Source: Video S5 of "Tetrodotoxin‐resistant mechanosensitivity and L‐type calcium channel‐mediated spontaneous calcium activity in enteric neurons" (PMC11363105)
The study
The authors image calcium in the enteric nervous system of dissected embryonic, fetal, newborn and adult mouse guts, and test how drugs and mechanical stimulation affect it.

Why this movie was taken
It is part of the drug tests on spontaneous activity at E18.5. Gut from Ht-PA::Cre x GCaMP6f mice expresses the calcium sensor GCaMP6f (green, brighter when calcium rises) in neural crest-derived cells (neurons, glia, progenitors); in about 20% of embryos smooth muscle may also express it. The gut is gently pressed against the dish bottom by a thread in its lumen, to limit bulk movement. It is filmed before and after nicardipine, an L-type calcium channel blocker (10 µM in the paper), is added to the dish. Spinning disk confocal, x10 objective, acquired at 2 Hz. The movie opens with a title card naming duodenum and jejunum; the caption says duodenum only, so the segment shown is unsure. Printed clock, apparently min:s, reads 03:39 at the end; scale bar 100 µm.

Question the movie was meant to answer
Does spontaneous calcium activity, or the shape of the tissue, differ before and after nicardipine, and if so how and where?

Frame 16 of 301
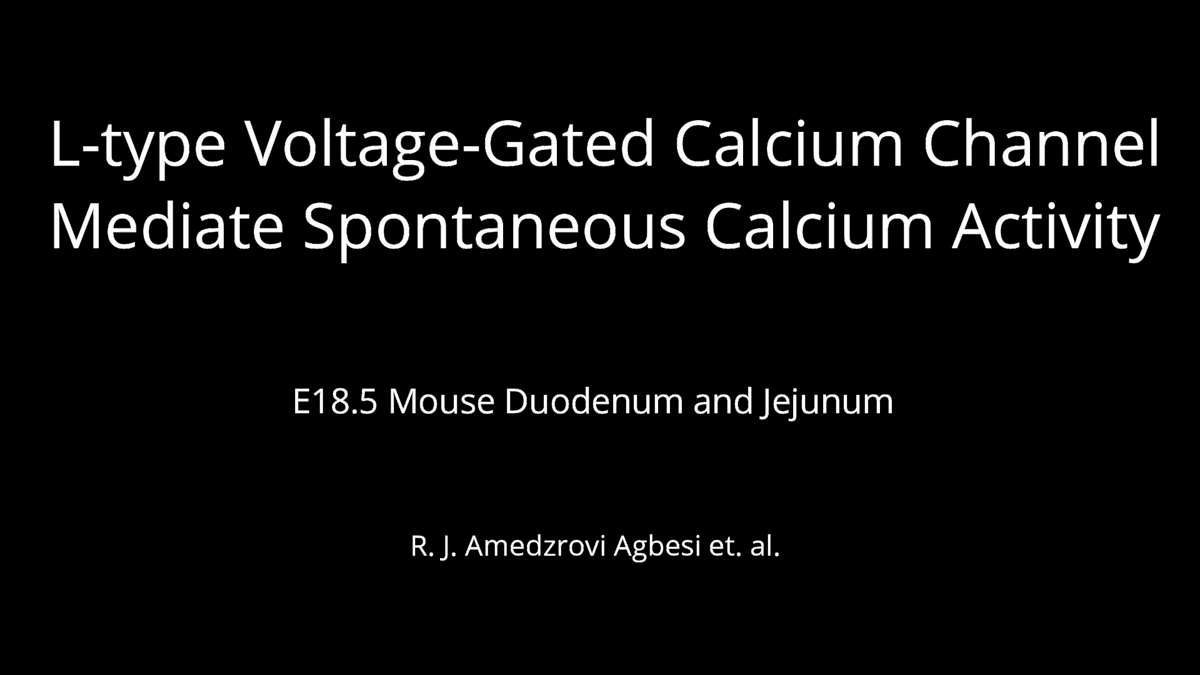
The system is the small intestine of a mouse fetus about a day before birth, with its enteric nervous system already laid out between the muscle layers. Neural crest cells have colonised the gut and formed a network of ganglia containing neurons, glia and remaining progenitors, joined by nerve fibre bundles. These cells carry GCaMP6f, so a brightening reports rising cytosolic calcium. In neurons, such rises usually follow depolarisation, through voltage-gated channels and release from internal stores; glia rely more on receptor-driven store release. Smooth muscle around the ganglia contracts when L-type channels admit calcium, and in fetal gut this produces myogenic waves that need no neural command.

Nicardipine blocks L-type channels, which both muscle and neurons can carry. A loss of signals could therefore mean that neurons lost their own calcium entry, that quiet muscle stopped stretching them, or, if muscle expresses the sensor in this embryo, that muscle signals themselves vanished. Tissue that moves or relaxes would help separate these.

The tissue's state cannot be judged yet: only the title card is showing, naming duodenum and jejunum. Its claim that L-type channels mediate the activity is the authors' conclusion, still to be tested against the frames.

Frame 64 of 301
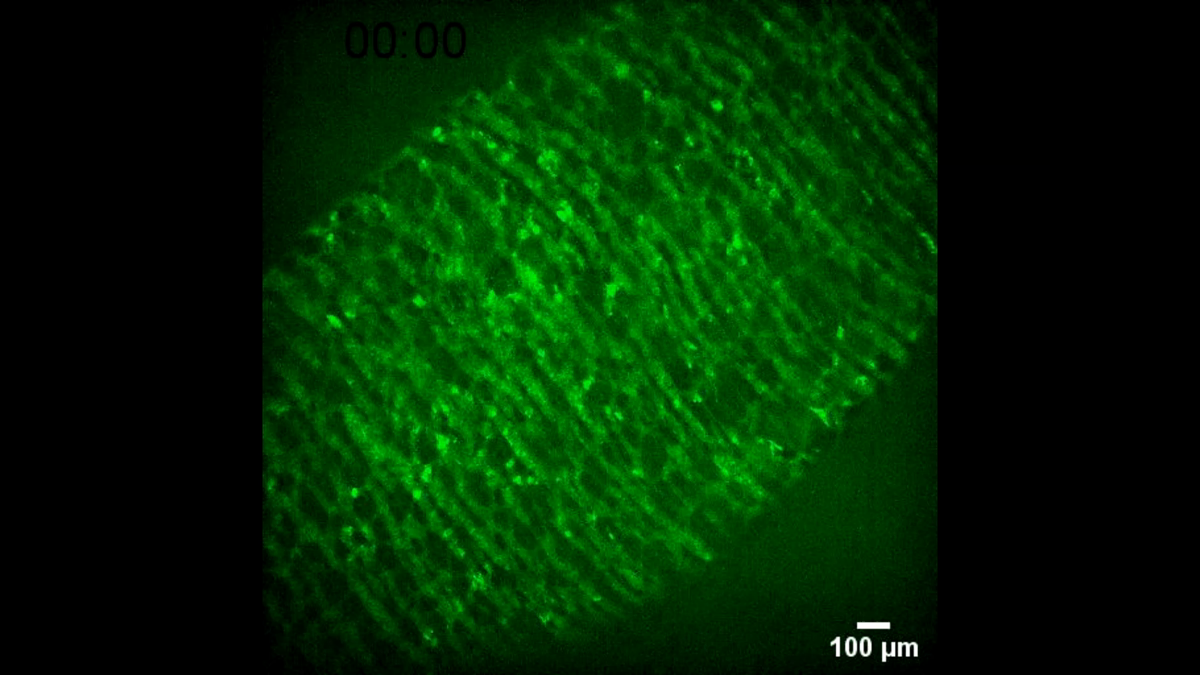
The crest-derived network is now visible at the start of the recording, presumably before nicardipine, though no label states this. Its cells form close-set cords running mostly across the gut, perpendicular to its long axis, with thinner links enclosing dark, unlabelled gaps. This fits the myenteric plexus, whose ganglia in the fetal mouse small intestine are known to line up in circumferential bands. The same direction is taken by the circular muscle, so muscle expressing the sensor could add to the striped glow, but the cords' knotted, meshed texture favours ganglia.

Most cells share a moderate baseline, while scattered single cells and small clusters stand out brightly. Those may have raised calcium, or may simply carry more sensor or lie better in focus; one time point cannot tell. No wide band of the wall is bright and no constricted ring is evident, so the tissue is probably between contractions, giving a resting reference for what follows.

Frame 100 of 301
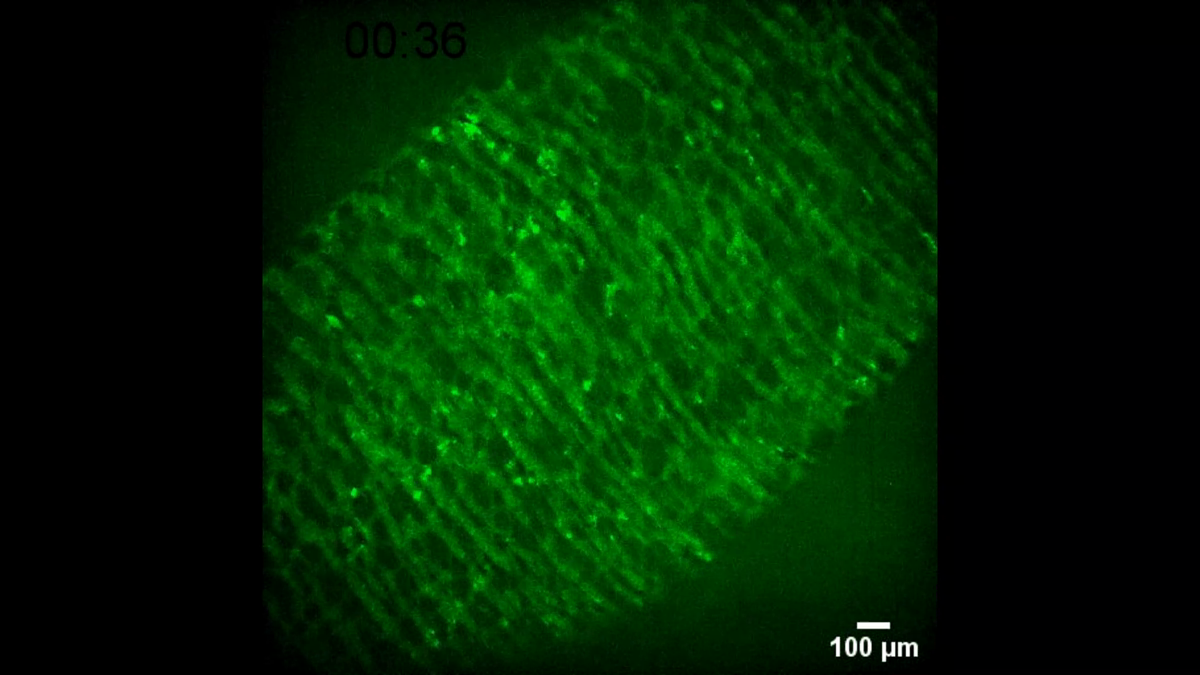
The gut wall is at rest while single cells and small groups raise calcium at their own times. Near one margin, a small group rises slightly at about 00:21, then flares to over twice its resting brightness at 00:33 and is already fading at 00:36. Near the opposite margin, a cell that was bright from the start rises again until about 00:20 and drops back by about 00:28. In mid-wall, an elongated cell within a cord jumps at 00:22, peaks at 00:24 and is near baseline by 00:36; two other distant sites also peak around 00:23. Their onsets and durations differ and nothing travels between them, which suggests local excitation more than one network-wide command. Neurons firing spontaneously are plausible, but glia or isolated muscle cells could give similar signals.

Many cells that were bright at the start lose brightness over these 36 seconds, some abruptly and some gradually, while the tissue as a whole dims only by about a twentieth. General bleaching alone therefore does not explain them; calcium settling after the gut was handled, or single cells bleaching faster, could. Others stay bright, which fits high sensor content or sustained calcium. There is no visible contraction. Nothing marks nicardipine's arrival, so this may simply be baseline.

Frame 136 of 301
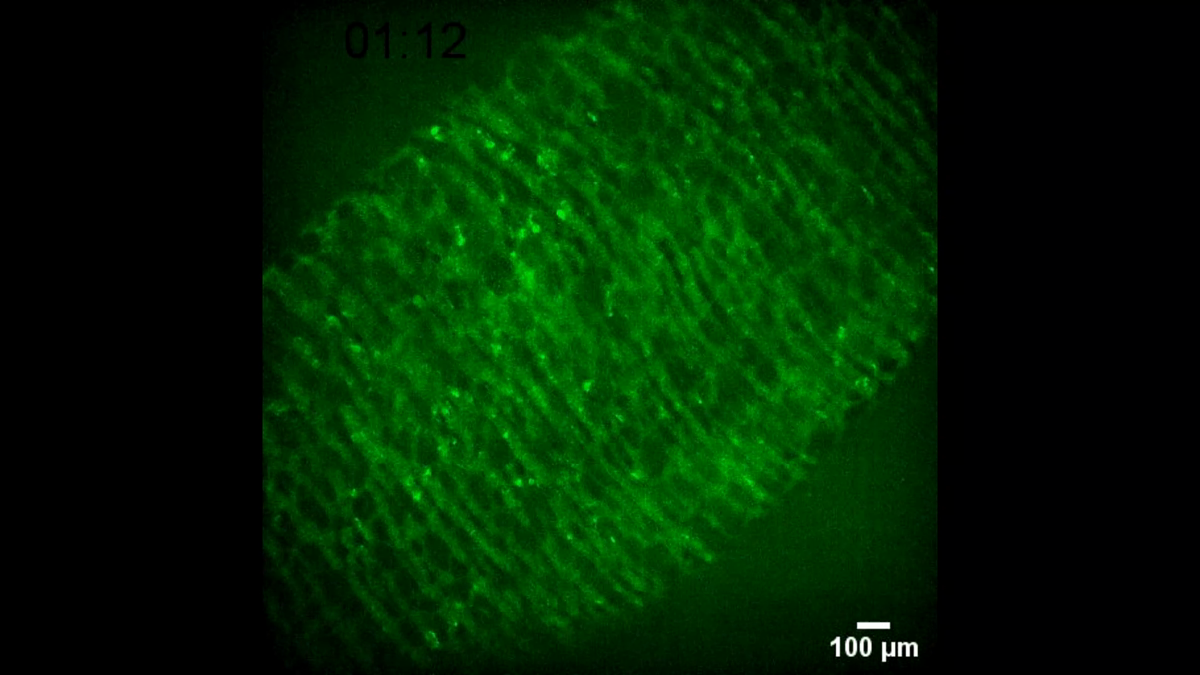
Single cells and small groups keep raising calcium independently, while the wall around them shows no contraction. The marginal group that peaked at 00:33 is back at baseline by about 00:44. A thin cell beside the bright mid-wall cluster rises from about 00:36, peaks at 00:52 and takes until about 01:17 to settle, whereas another cell flares and recovers within about five seconds around 00:39. A second group further along the first margin is active from 00:58 to 01:08, and between 01:03 and 01:11 two cells roughly a millimetre apart flare and recover. One small cell, not far from that margin, fires at 00:35 and again at 01:12, so at least one site is repeatedly active. An irregular mid-wall cell dims smoothly instead, without a transient.

Nothing visibly spreads from one site to the next, which favours local triggers over a network burst or muscle wave. In guts from this same cross, local uncoordinated sparks are the pattern reported when the sensor is in crest cells, and tissue-spanning waves when it is in mesenchyme (PMC11458798), so crest cells are the likelier source here. The range of durations, from about 4 to 40 seconds, may mean that several cell types or calcium sources contribute. Whether L-type channels contribute is still untested, since no drug addition is marked.

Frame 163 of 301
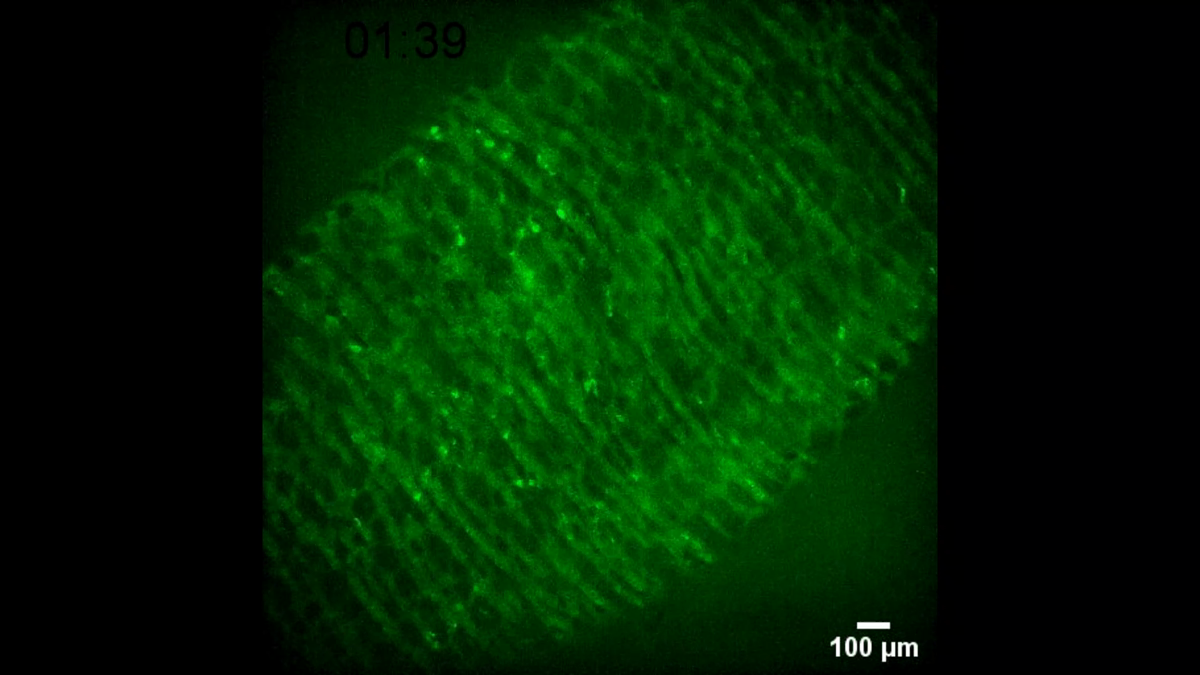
The network stays active for another 27 seconds, with calcium rising in isolated cells rather than across the wall. A mid-wall cell is bright from about 01:12 to 01:19, peaking at 01:15. Another mid-wall cell is compact until 01:30, then from 01:31 shows a larger, irregular outline with a neighbouring spot that lights up at about the same time. Calcium has probably risen into short processes or a touching cell, because real outgrowth would be much slower; the shape would suit a glial cell or a neuron. Near one end of the filmed segment, a thin elongated cell begins to brighten at about 01:35 and is still bright at 01:39. New transients keep appearing about as often as in the preceding minute, so the activity is not running down quickly.

Other cells, including a rounded cluster near the opposite margin, are dimmer by the end. The wall is not perfectly still: since 00:00 it has spread smoothly outward by about 1%, only a few micrometres near each margin. That is too steady for a contraction and fits a gut slowly flattening or relaxing under gentle pressure. With no drug addition marked, the dependence of the transients on L-type channels remains unresolved.

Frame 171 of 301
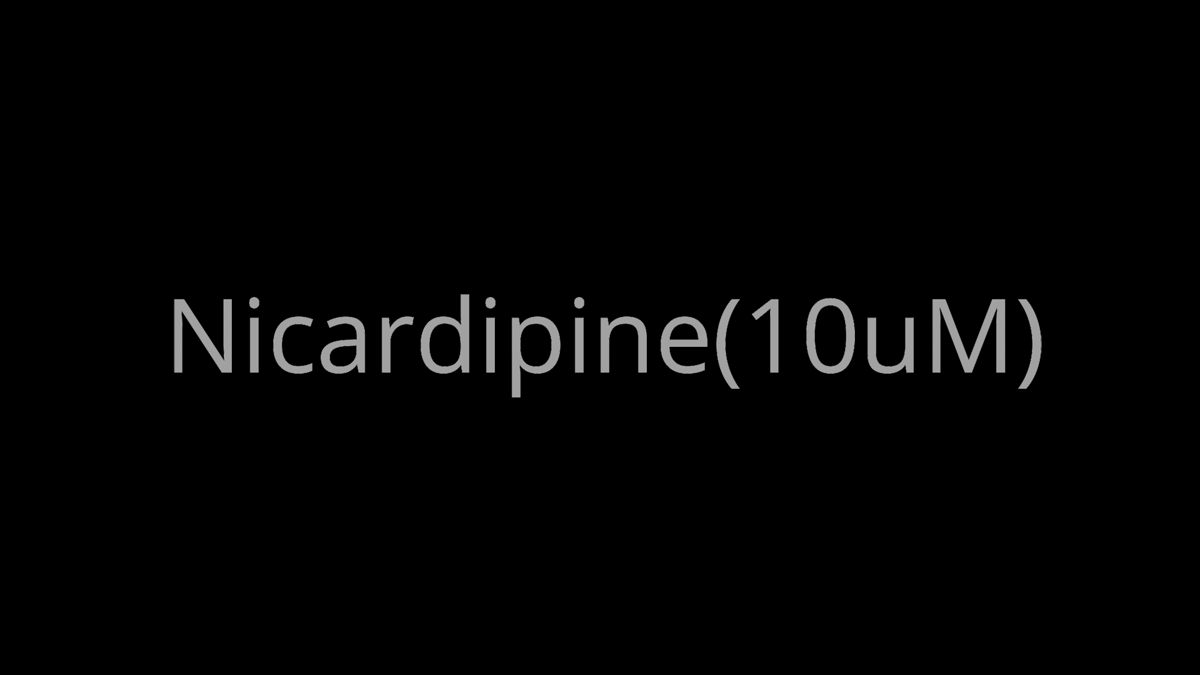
The gut now passes from its untreated state to nicardipine at 10 µM, as a title card announces, so the sparse, asynchronous activity up to 01:39 was very probably the pre-drug baseline. The tissue itself is not shown, so no response can be read yet, and the card does not say how long the drug acted before filming resumed.

Nicardipine binds L-type channels and stabilises their inactivated state, blocking calcium entry most strongly in cells that are depolarised. Fetal gut muscle relies heavily on these channels to contract, whereas enteric neurons also have other calcium channels, and glia can release calcium from stores. If single-cell transients persist, those other routes are probably enough; if they stop, L-type entry is implicated, though 10 µM may also affect other channels. Because no contraction was evident in the sampled baseline frames, continued stillness afterwards would say little about muscle block.

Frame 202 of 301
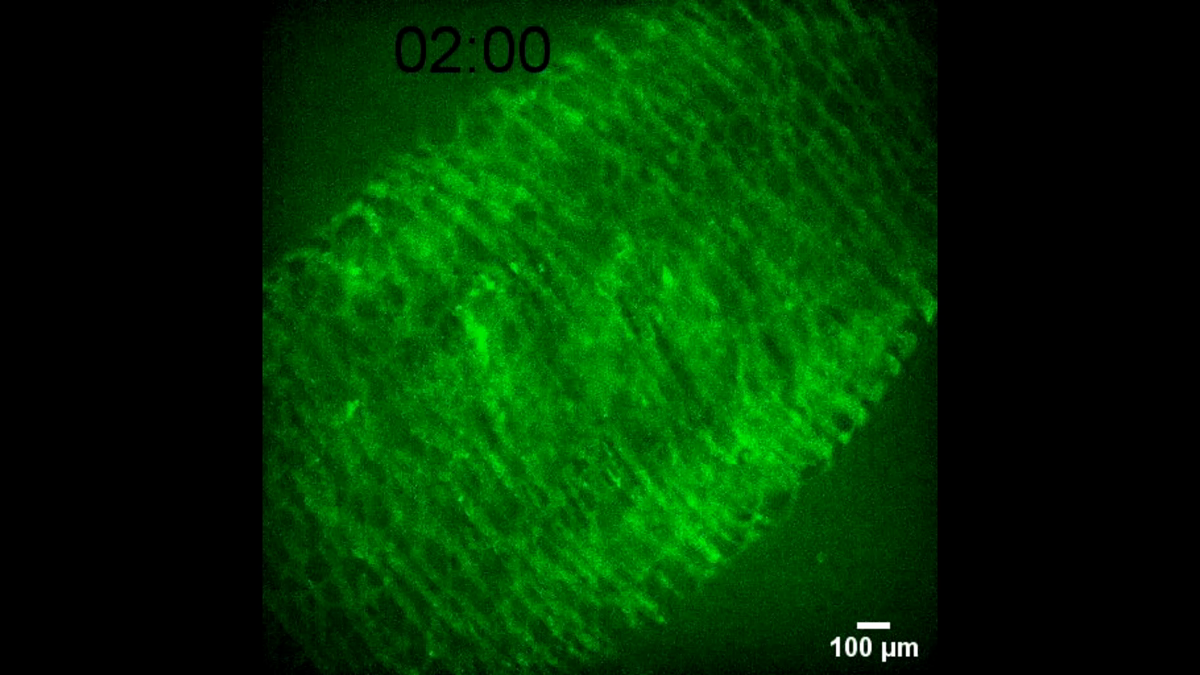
The nicardipine-treated gut still has an intact crest-derived network and a clear GCaMP6f baseline, so L-type block has not visibly damaged the plexus. It is the same stretch of wall as before: its meshes and brightest mid-wall patch can be matched, but lie about 220 µm further along the gut's long axis, so the gut slid while the drug was added. Matched points are about 1.5-2% further apart both along and around the gut than at the end of the baseline. That is a slight enlargement, which could be muscle relaxation but continues the slow spreading already seen before the drug. No constricted ring is present.

The main change is in the single cells. Fewer than half of the compact bright cells that stood out at the end of the baseline still do, while the fine texture of the cords is about as sharp, so gross defocus is an unlikely sole cause; calcium may have fallen in those cells. An irregular elongated group and a small compact cell in mid-wall, plus a small cell toward one end, stand out now. The diffuse glow in mid-wall and along the margins is more prominent, but the bath looks brighter too, so absolute calcium levels cannot be compared.

The clock probably does not measure drug exposure. Later frames must show whether the local transients persist.

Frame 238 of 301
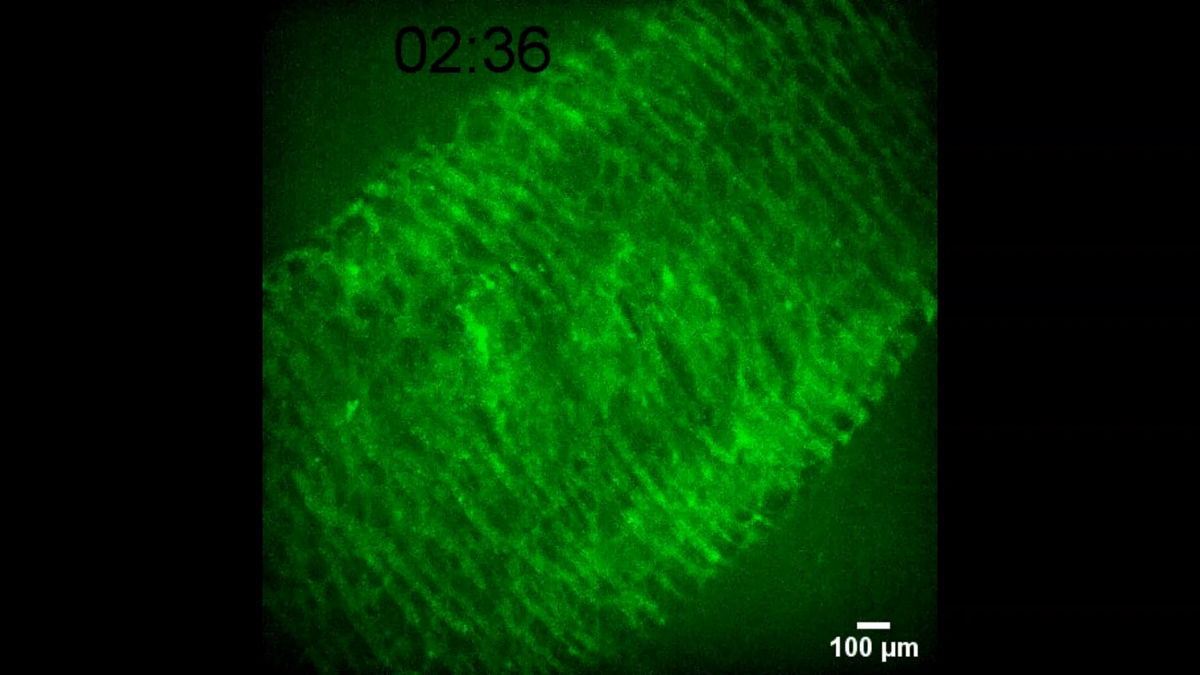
The crest-derived network is much quieter under nicardipine, though not silent. Over 36 seconds one small cell flares at about 02:03 and is back near baseline by 02:06, a small mid-wall spot peaks weakly at about 02:06 and fades over the next 15 seconds, and a small site near one end of the segment rises slowly from about 02:24. In the baseline, a new and mostly stronger transient began somewhere in the field about every two seconds. The irregular elongated group and the compact cell in mid-wall, and the small cell toward one end, stay steady relative to their surroundings, so high sensor content or steadily raised calcium explains them better than firing. A short, thin cell or process between mid-wall and the margin fades by about 02:24, which could be a weak calcium change.

This fits L-type entry helping to trigger most baseline transients, directly in crest cells or through muscle, while the few survivors may use other channels or stores. Rundown during the unfilmed gap could also explain the quiet. The resting glow is still present, so it probably does not need continuous L-type entry. The outward creep of the wall has stopped, and nothing contracts; because no contraction was seen before the drug either, muscle block remains unshown.

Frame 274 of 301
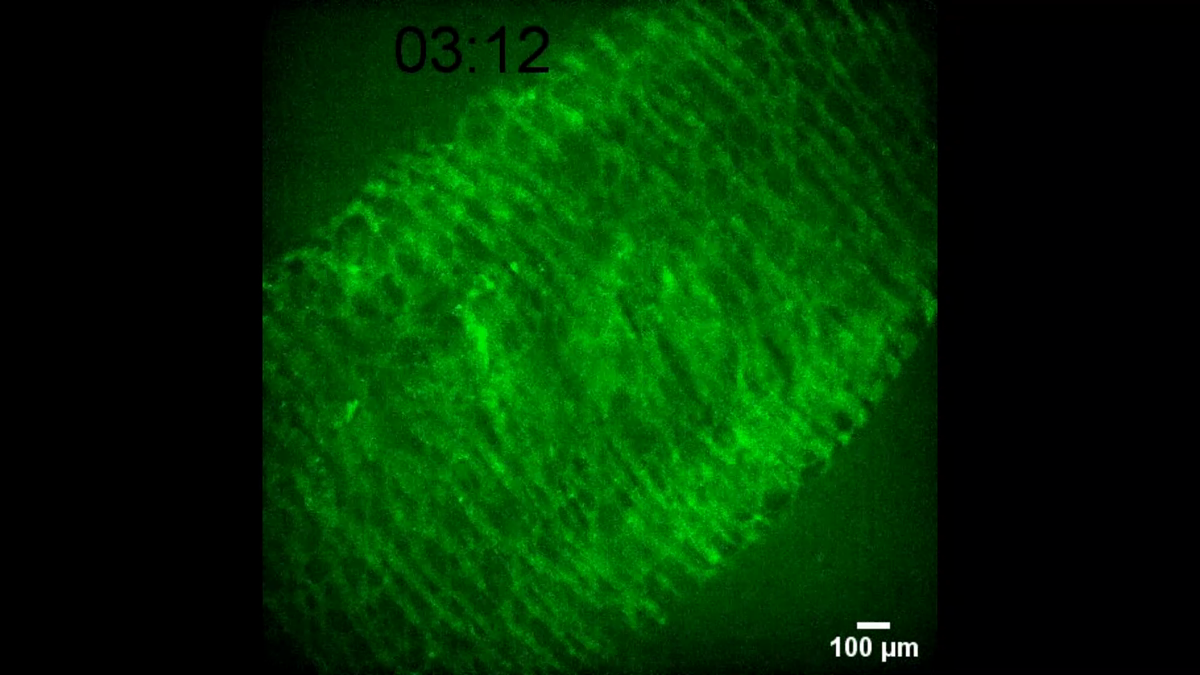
The nicardipine-treated network stays sparse in its activity for another 36 seconds, with a few residual transients. A small cell near one end of the segment flares at 02:45, is brightest at 02:46 and has faded by about 02:51, a time course like those of the baseline. The slow site that began to rise at 02:24 has settled by about 02:44. A cell near the margin brightens weakly around 02:50; it lies where a strongly active cell lay before the drug, so that site probably still signals, but less. A tiny mid-wall spot rises from about 02:52 and is still raised at 03:12. Most sites that flared before the drug, followed to their new positions, show no transient.

Some cells can therefore still raise calcium under L-type block, probably through other voltage-gated channels or stores, or because the block is incomplete. With over a minute this sparse, chance is a poor explanation for the difference from baseline, but rundown remains possible without a vehicle control.

The irregular elongated group and compact cell in mid-wall keep their shape and brightness. The cords, meshes and margins hold their places to within about a micrometre, so no contraction and no further relaxation occurs. Whether the quiet arises in neurons, glia or muscle cannot be told here.

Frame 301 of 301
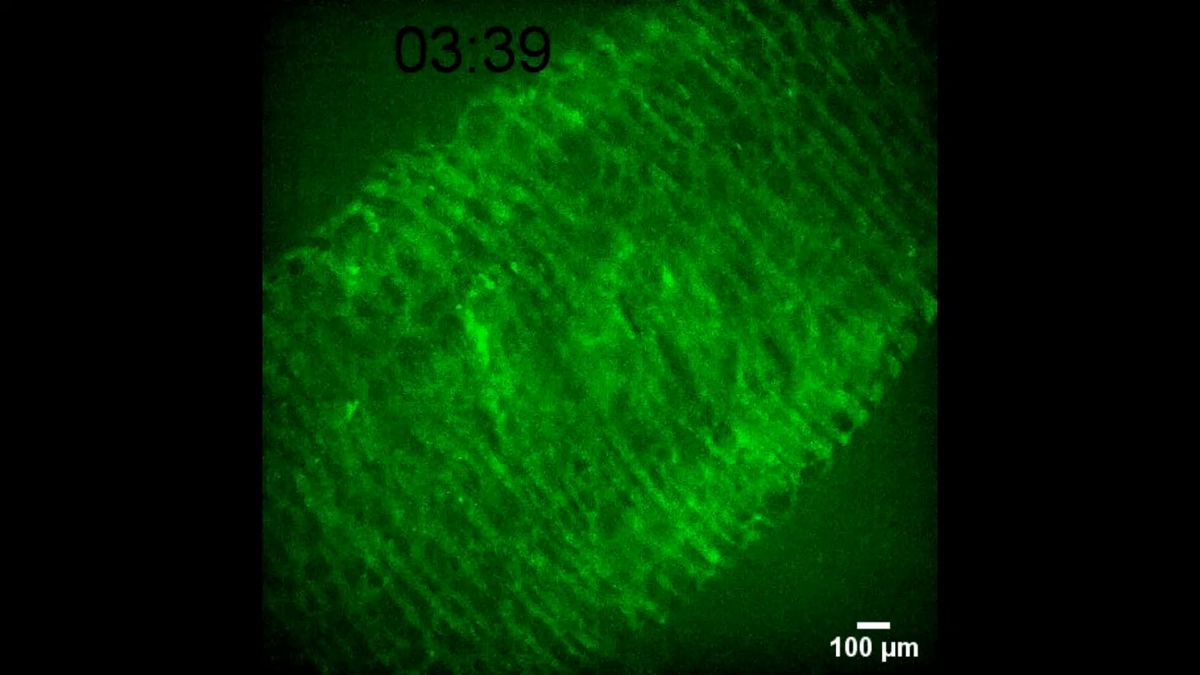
The nicardipine-treated network stays almost quiet to the end of the recording. From 03:12 to 03:39 the tiny mid-wall spot fades back by about 03:25 and no new clear transient begins. The irregular elongated group and the compact cell in mid-wall hold their shape and brightness, and the small cell toward one end persists, so these signals still look like sensor content or steady calcium. The cords, meshes and margins do not move.

Across the movie, the baseline shows dozens of local, unsynchronised transients scattered over the wall, a new one about every two seconds, while nearly 100 seconds under nicardipine show only a handful, mostly small or weak. The cord pattern and resting glow remain. L-type channels therefore probably help generate most of the transients, directly or through muscle, but a few cells can signal without them, or the block is incomplete. Without a washout or vehicle control, rundown remains possible. The wall spreads by about 1% before the drug and is about 1.5-2% larger when filming resumes, then stays fixed. It forms no constriction in either period, so this movie does not separate a drug-induced relaxation from settling that had already begun.

